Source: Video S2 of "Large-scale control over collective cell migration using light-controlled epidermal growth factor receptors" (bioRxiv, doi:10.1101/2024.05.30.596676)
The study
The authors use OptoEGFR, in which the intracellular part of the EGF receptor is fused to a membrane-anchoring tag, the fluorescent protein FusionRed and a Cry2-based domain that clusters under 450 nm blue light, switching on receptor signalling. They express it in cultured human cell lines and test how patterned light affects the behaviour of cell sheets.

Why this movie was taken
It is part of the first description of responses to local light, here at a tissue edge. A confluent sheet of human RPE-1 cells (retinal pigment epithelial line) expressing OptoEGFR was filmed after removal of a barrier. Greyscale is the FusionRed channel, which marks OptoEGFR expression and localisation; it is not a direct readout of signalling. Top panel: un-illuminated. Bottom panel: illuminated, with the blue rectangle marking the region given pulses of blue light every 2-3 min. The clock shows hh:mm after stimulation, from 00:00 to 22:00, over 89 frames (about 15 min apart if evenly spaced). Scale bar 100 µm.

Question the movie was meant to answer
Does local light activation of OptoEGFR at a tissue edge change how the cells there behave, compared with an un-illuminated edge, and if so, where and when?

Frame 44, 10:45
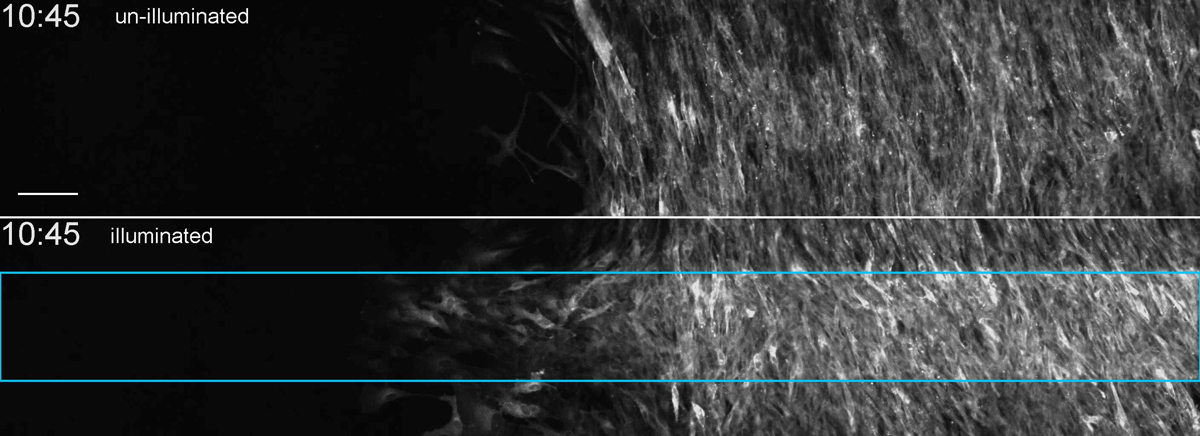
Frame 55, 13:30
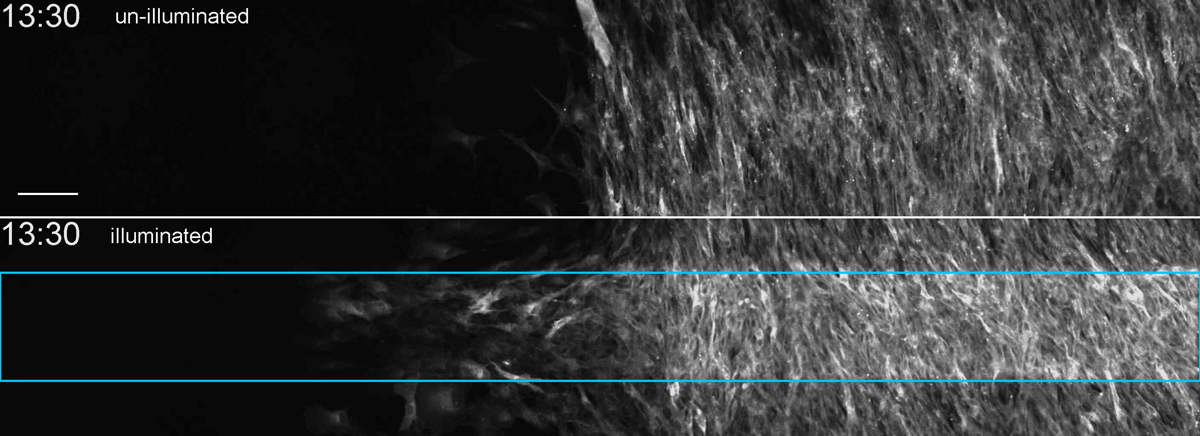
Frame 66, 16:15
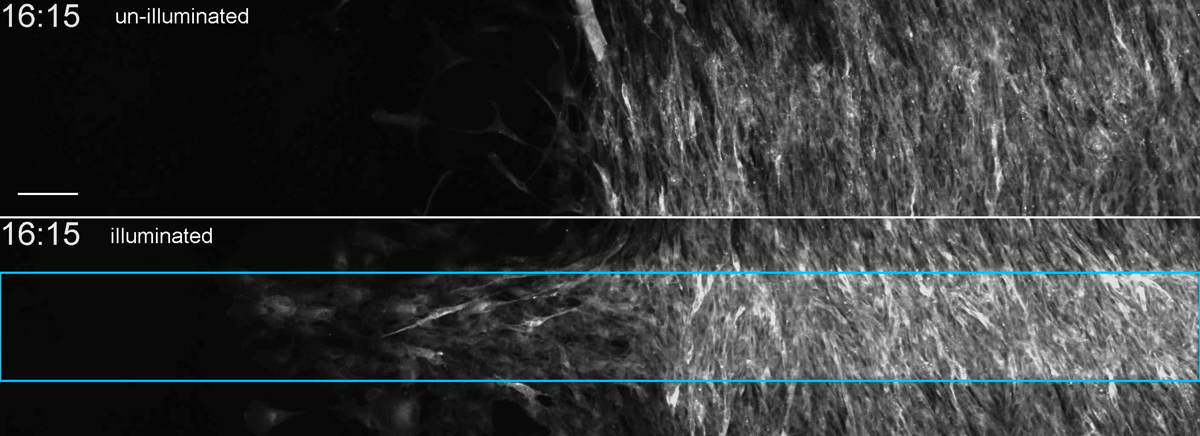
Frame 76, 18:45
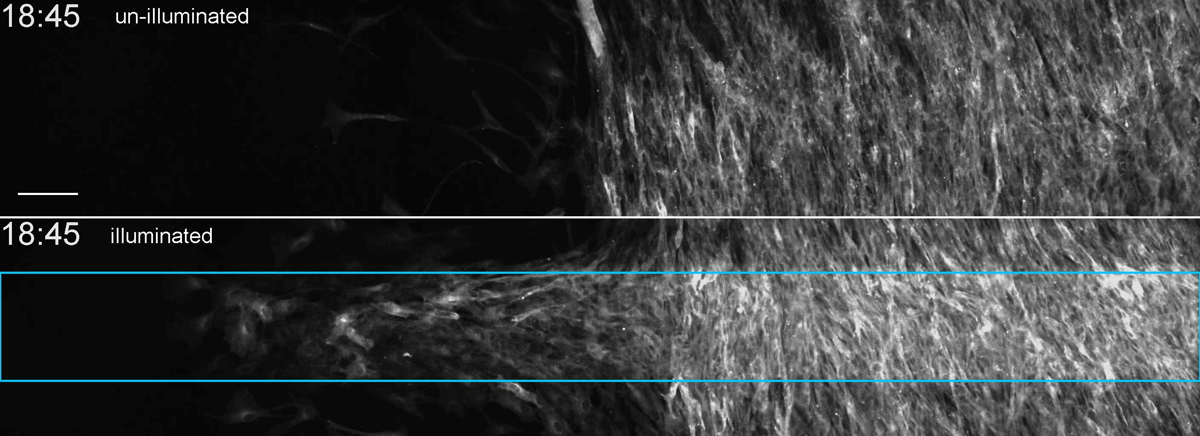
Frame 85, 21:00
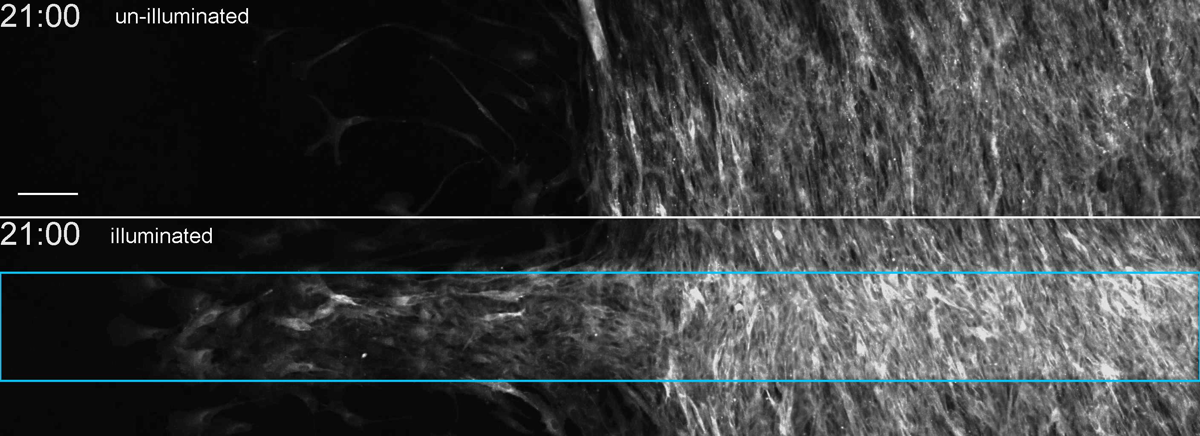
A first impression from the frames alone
The light boundary in open space may act as a one-way gate that keeps cells in. Frames: labelled cells from the lower-flank gap cross into the light between about 10:45 and 15:45. The stream's sides later match the edges of the light while the flank gaps become sparse, although nothing physical confines it. The notes record crossings inward, and no clear departure is evident in these frames. Inference: a cell straddling the boundary would have receptor signalling on one side only, which could bias protrusion into the light, so a lasting one-way bias would both recruit and retain cells. Attraction between cells or contact with the dense stream could give the same pattern.

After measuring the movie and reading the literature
The light edge is not one-way
In one film, cells carrying a light-switched growth-factor receptor fill a lit strip with fairly sharp sides, but of five edge crossings scored by bright cells three went in and two came out, one of them for good, so the light edge is not a one-way gate.

The proposal was that the border of the light, out in the open gap, lets cells in and keeps them in. The tests it most needs come first. Tracking every nucleus, isolated cells and a signalling sensor are not available in this movie. The one population test I could run, sideways velocity at the edges, does not support it: just outside the lower edge movement is 3.7 µm/h towards the light with an interval that includes zero, and just outside the upper edge it is 3.0 µm/h away from the light. A finer block size had made the lower edge look significant; I no longer rely on that.

What is seen is this. Beyond the old border the stream has fairly sharp sides: at frame 76 labelled coverage falls from 0.95 to 0.25 across the upper edge and from 1.00 to 0.53 across the lower. Close to the old border the stream spreads past the light instead. The lower flank thins late, but the upper flank fills, and one large lower cell leaves through the bottom of the picture, away from the light.

Five crossings by bright cells could be scored. Three go in at the lower edge, between about 11:15 and 15:00. Two go out. One is clear: at the upper edge a cell inside the light at 13:30 extends into the dark at 14:30, moves its body across between 15:15 and 15:45, lies about 80 µm further out by 17:15, and stays out until 22:00. The other, at the lower edge, slips back to straddle or sit just outside, and a small misplacement of the drawn line could change that call. Three of five says nothing about rates (p=1.0). A sixth cell stays just inside and drifts inward, which favours retention; a seventh nears the edge and moves off, which does not.

So no departure is the wrong description and a strict gate is excluded by one clear case. A modest inward bias remains likely, but mainly because of other data: inward flow around the lit circle in Video S1, bright rays beyond the tissue in Video S9, and the authors' velocity and inhibitor plots. Faster growth along the strip with no sideways bias is not excluded.

The bias and its cause are the authors' own model: partly lit cells move into the light, and a flux into lit regions plus diffusion shapes the tissue. What is left is that cells also leave, seen once clearly. That is a caution rather than a discovery.

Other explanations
1. Strict one-way gate. For: sharp sides over part of the stream; E stays in. Against: 2 of 5 scored events are outward, D completely, protruding into the dark while its rear was in the light; F approaches and leaves. About 2%.
2. Geometry only, no lateral bias: the lit part of the old edge grows out faster and keeps its width. For: leftward flow -28 to -32 µm/h inside with sideways flow under 1. Against: a step persists for hours and 3 cells entered. About 25%; not excluded by the velocity data.
3. Attraction to, or pulling by, the dense stream. For: entering cells touch neighbours; the authors allow pulling. Cannot be separated from 1 or 2 with this movie; may contribute.
4. Lower-flank thinning by leftward movement (about -22 µm/h) and loss through the crop bottom. Likely part of it.
5. Display artefact or overlay offset. The line hides about 3 rows, with ringing about 5 rows either side. It could change the straddling and re-exit calls (4-13 px), not D's 48 px path. If the re-exit is dropped the count is 3 in, 1 out (p=0.62).

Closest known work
Nearest: the source preprint 10.1101/2024.05.30.596676 (opened). Same movie, same straddling-cell mechanism, same inward boundary flux. What is left: single-cell crossings in both directions in the gap, from 5 events.
PMC10553818 (opened, passages): local opto-PI3K steers single HL-60 cells. Same idea of a subcellular light cue; differs in cell type, minutes scale and spots placed on the cell rather than a fixed edge.
PMC10739161 (opened, passages): fibroblasts polarise on crossing from soft to stiff. A boundary bias, but mechanical, with no light or EGFR.
PMC8473723 and PMC4029798 (search openings only): OptoFGFR2 promotes migration; local photoactivated Rac1 induces lamellipodia.

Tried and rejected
Drift, duplicate frames and saturation as causes. Banding from the first line interpolation: key tracks redone on raw red frames and unprocessed crops. Far-upper flow band dropped because it includes the static label. My earlier statement of a net inward flow at the lower edge is withdrawn: it does not survive coarser blocks. My earlier 'ten times' ratio is corrected: leftward flow is about 6-8 times sideways flow outside the edges and far more inside. Step position from interpolated rows is not used as evidence of alignment finer than about 5 px. Tracking all nuclei: not possible.

